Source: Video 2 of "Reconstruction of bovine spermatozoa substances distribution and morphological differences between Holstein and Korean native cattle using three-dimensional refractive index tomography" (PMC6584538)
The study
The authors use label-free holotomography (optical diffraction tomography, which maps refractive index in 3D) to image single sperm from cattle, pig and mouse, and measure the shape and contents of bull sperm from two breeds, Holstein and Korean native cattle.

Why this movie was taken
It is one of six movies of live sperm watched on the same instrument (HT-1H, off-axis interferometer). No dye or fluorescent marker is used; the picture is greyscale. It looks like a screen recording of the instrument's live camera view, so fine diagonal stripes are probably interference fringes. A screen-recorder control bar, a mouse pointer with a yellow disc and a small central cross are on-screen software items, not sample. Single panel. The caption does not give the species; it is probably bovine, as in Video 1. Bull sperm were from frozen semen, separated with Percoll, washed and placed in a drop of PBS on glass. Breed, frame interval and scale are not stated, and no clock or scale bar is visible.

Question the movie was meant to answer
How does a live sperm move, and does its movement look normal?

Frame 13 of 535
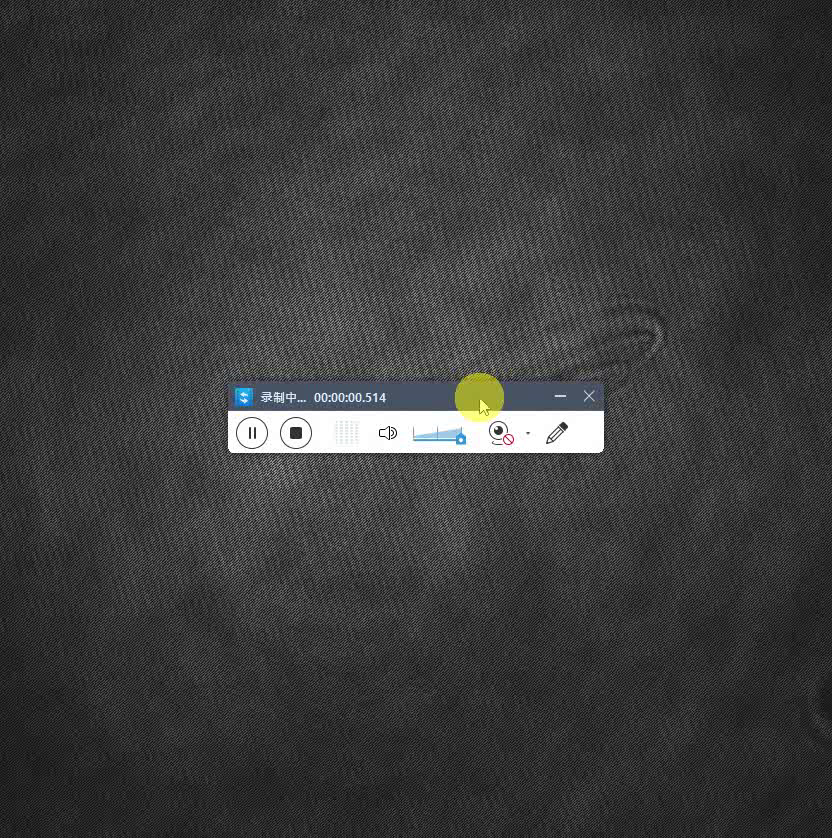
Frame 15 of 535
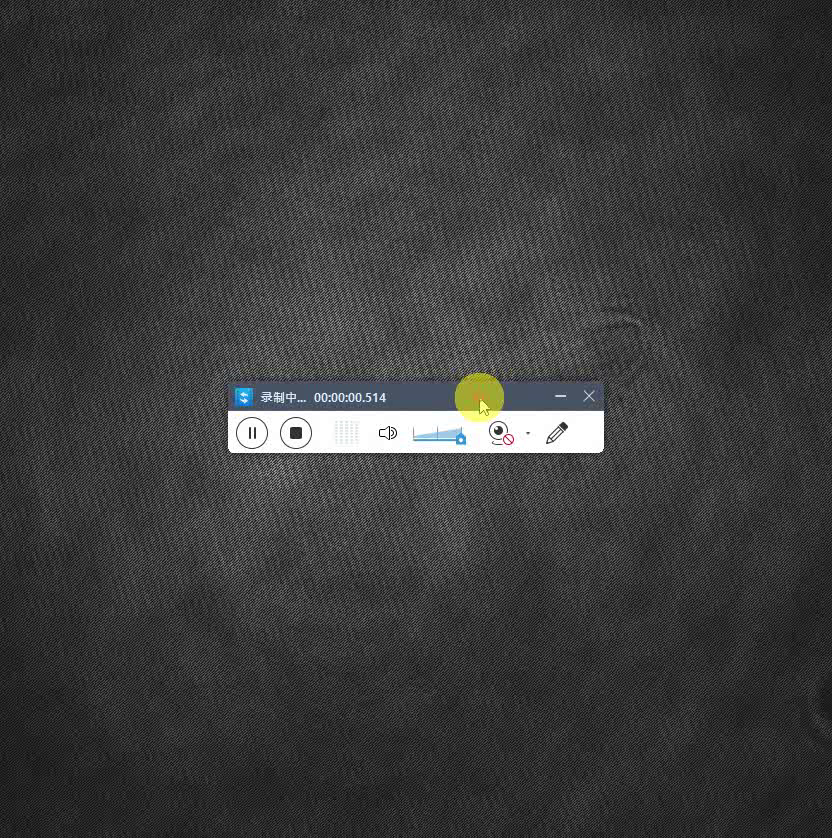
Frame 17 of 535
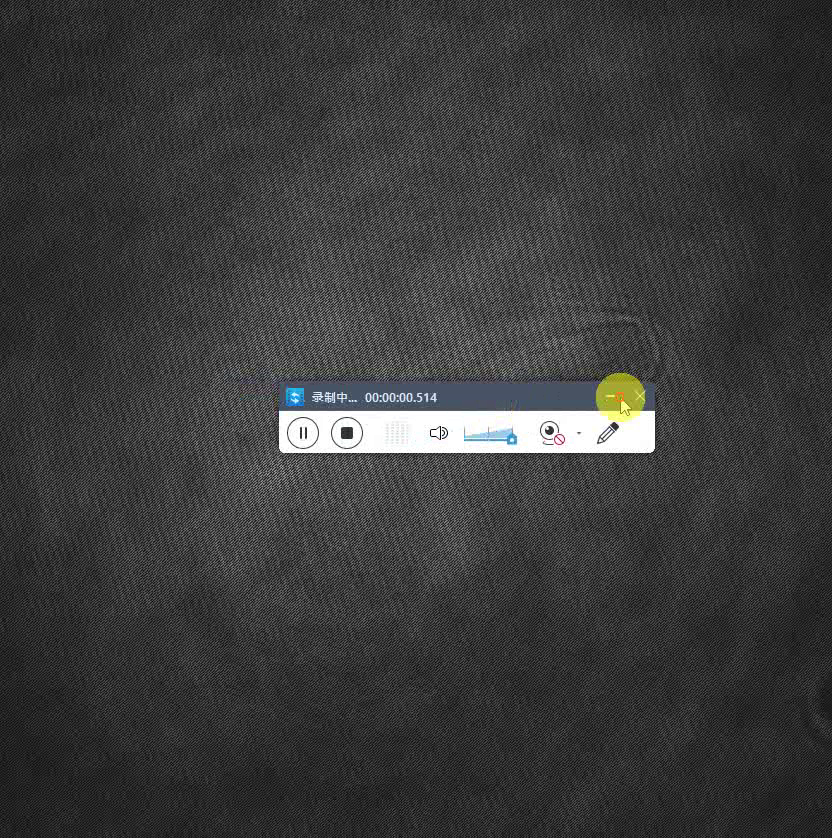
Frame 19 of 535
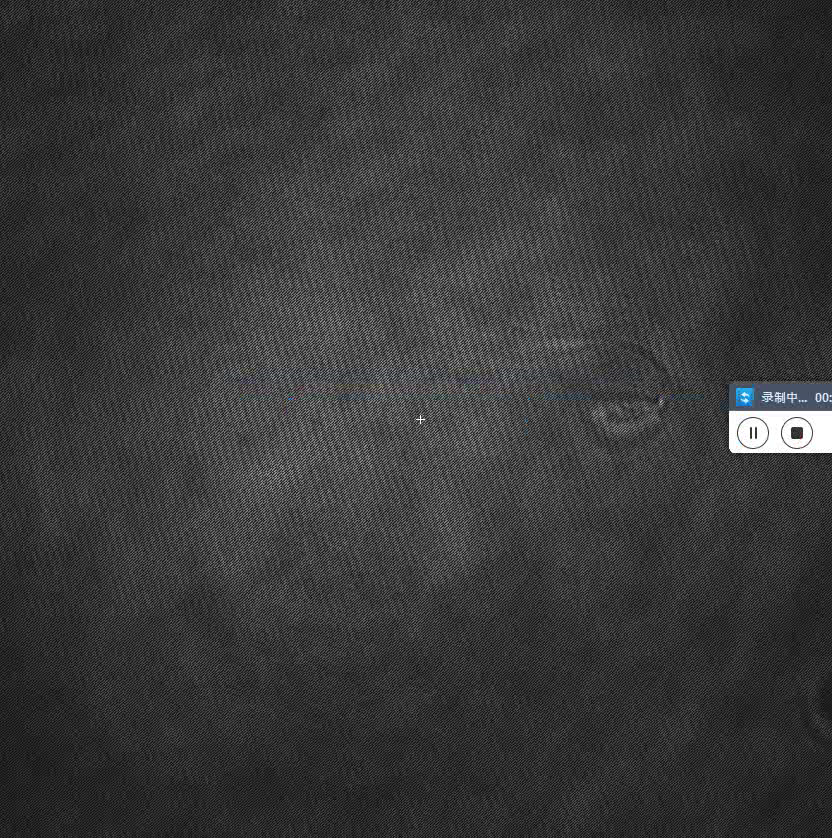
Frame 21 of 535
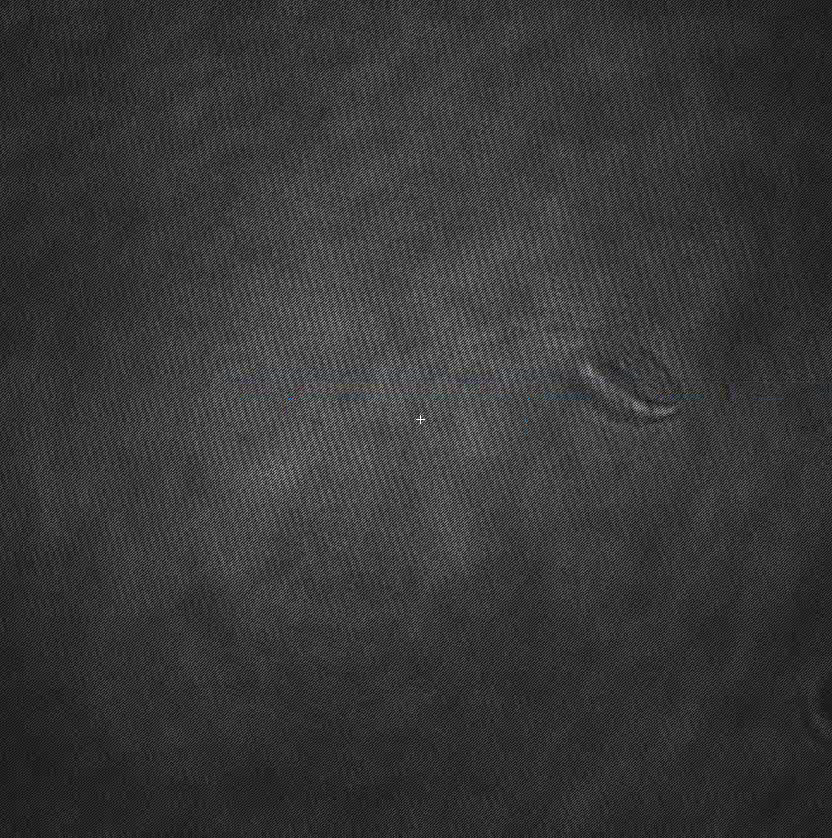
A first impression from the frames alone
The mean heading of the folded sperm turns steadily one way, so its path may be a large curve under the zigzag. Seen by eye: when each pair of opposite swings is averaged, the direction of the leading bend rotates the same way through the movie. It points roughly to the right at frames 62/77, up and right at 157/168, about upward at 229/241, up and left at 336/351, about left at 397/412 and 428/443, and downward-left at 458. A translating stage cannot rotate a heading. Inference: a constant bias, from an asymmetric tail stroke, the off-axis folded head, or swimming next to the glass, turns the cell slowly while rolling produces the faster swing. The notes did not report this, and it weakens the summary's suggestion that rolling lets this asymmetric swimmer go straight on average. Cell identity is uncertain across about frames 302-332, but the turn is already present before that gap.

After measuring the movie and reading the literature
Folded bull sperm slowly circle while rolling
A sperm bent double like a hairpin swims bend first and zigzags, and its average direction turns about half a circle one way over the movie, so its path is a wide curve; the one other freely swimming hairpin sperm filmed in the movies opened turns the same way, but the cause is untested.

What cannot be tested here comes first: height above the glass was not recorded, roll handedness cannot be read from one focal plane, and no straight-tailed sperm gave a usable control. The cause of what follows is therefore open.

The sperm is folded into a hairpin and swims with the bend in front. Frame by frame it alternates between a thin edge-on bar and an open loop, which I infer is rolling, while the bend swings from side to side. The first reader suspected that the middle of that swing turns one way.

It does. I read the bend heading by eye in about 90 frames and measured the body axis again; the two agree to a median 3.3 degrees, although the eye reading seeded the measurement. One swing lasts about 26 frames. Under it, heading turns anticlockwise at 0.43 degrees per frame, 0.36 before and 0.34 after the gap where identity is uncertain; the later value is loosely fixed. Both limits of the swing turn, from -26 to 152 and from 47 to 237 degrees, so changing swing phase cannot explain it. Refreshed and other video frames give similar rates. The turn is uneven: 12 of 16 cycle-to-cycle steps are positive (p = 0.011), with a flat start and one clear step back.

The path turns too. Corrected with passive rings, the cell moves toward 20-36 degrees in four early windows and 164-196 degrees in four late ones. No ring was present in between. I infer a radius of roughly one field width.

Of three hairpin sperm seen, two swam freely and both turn anticlockwise. The second, in MOESM4, turns about 400 degrees at 0.29 degrees per frame, 0.32 before it meets a neighbour. It swings faster, so it is probably another cell, but this is not proven. The third is tangled in place.

Rolling should largely cancel a bias fixed in the body, so a rolling chiral swimmer near glass is my favoured reading (about 50%). Incomplete cancelling in a strongly asymmetric cell is close behind (about 35%). The first reader's caution holds for this cell: rolling did not make it go straight.

The source paper captions the movie as distorted and rotary movement but, in the passages read, measures no movement. The nearest paper opened links rolling in bovine sperm to straight paths and its loss to circles; simulations agree, and bovine circling away from walls is reported. A rolling hairpin sperm with a curved averaged path was not found in my searches. It is a modest new case of familiar behaviour, from two abnormal recordings.

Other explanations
1. Uneven roll rate, or roll coupled to an asymmetric beat or an off-axis head, leaving a net turn without a wall (about 35%). For: a strongly asymmetric cell and a small turn per cycle (about 11 deg). Against: only that the same sense in two cells needs the same body asymmetry. With 2 of 2, a matching sense by chance is 1 in 2, so this is weak. The movie cannot separate it from the wall.
2. Random drift of heading (about 8%). For: scatter of 15 deg, 4 of 16 steps negative. Against: sign-flip p 0.011, and MOESM4 turns about 400 deg the same way.
3. Aliasing by the 12-frame video refresh (under 3%). Against: refreshed and other frames agree on sign and size, both limits turn, and a bounded swing cannot give a 180-400 deg turn.
4. Stage movement: cannot rotate heading; the path was corrected with rings in the windows measured.
5. Change of cell in the gap at about 290-332: the turn is already present before it.
6. Fluid flow rotating the cell: unlikely, not excluded.
The two movies might show one cell twice. The different swing rate argues against this but does not prove it; if so, the repeat is 1 cell of 1.

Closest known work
Nearest: PMC8387022 (opened by keyword): bovine sperm; rolling lets a sperm with an asymmetric beat go forward, and non-rolling sperm swim in 2D circles whose curvature follows asymmetry. Same: asymmetric bull sperm, rolling against circling. Left as new: a folded cell that appears to roll and whose averaged path still curves.
PMC11809349 (opened by keyword): simulations in which spinning makes asymmetric swimmers go straight, walls left out. Differs: our path is curved and a wall may be near.
PMC6199306 (opened by keyword): 3D bovine sperm paths and head spin; helix, ribbon and many irregular 'random' paths. Differs: folded sperm were not found in the passages read.
PMC11019440 (opened by keyword): bovine circular paths in deep capillaries, described as likely independent of walls; this counts against assuming a wall. Differs: pesticide treatment, head tracking.
PMC4354980 (abstract only): mouse sperm; rolling straightens the paths of asymmetric beaters, non-rolling cells circle.
PMC8249298 (abstract only): an asymmetric planar beat gives circles.
Searches for hairpin or bent-tail swimmers gave no matching measurement; older work on bent-tail bull sperm may lie outside the open collection.

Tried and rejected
- Compression or refresh artefact: rejected by comparing refreshed and other frames.
- Swing-phase sampling: rejected by tracking both swing limits separately.
- Stage drift: corrected with rings. Ring tracking in a check failed over frames 49-57 and 75-101 (low match scores) and was redone as a wider search; scores there were 0.81-1.0 over frames 49-97 and 0.59 at 101.
- Straight-tailed control in MOESM5: automatic axis tracking failed (3 readings), not counted.
- Normal movie MOESM2: no cell seen long enough in the sampled frames.
- Roll handedness: not attempted; one focal plane cannot tell near face from far face.
- Swing period in MOESM4: lies at the sampling limit, so not used as a value.

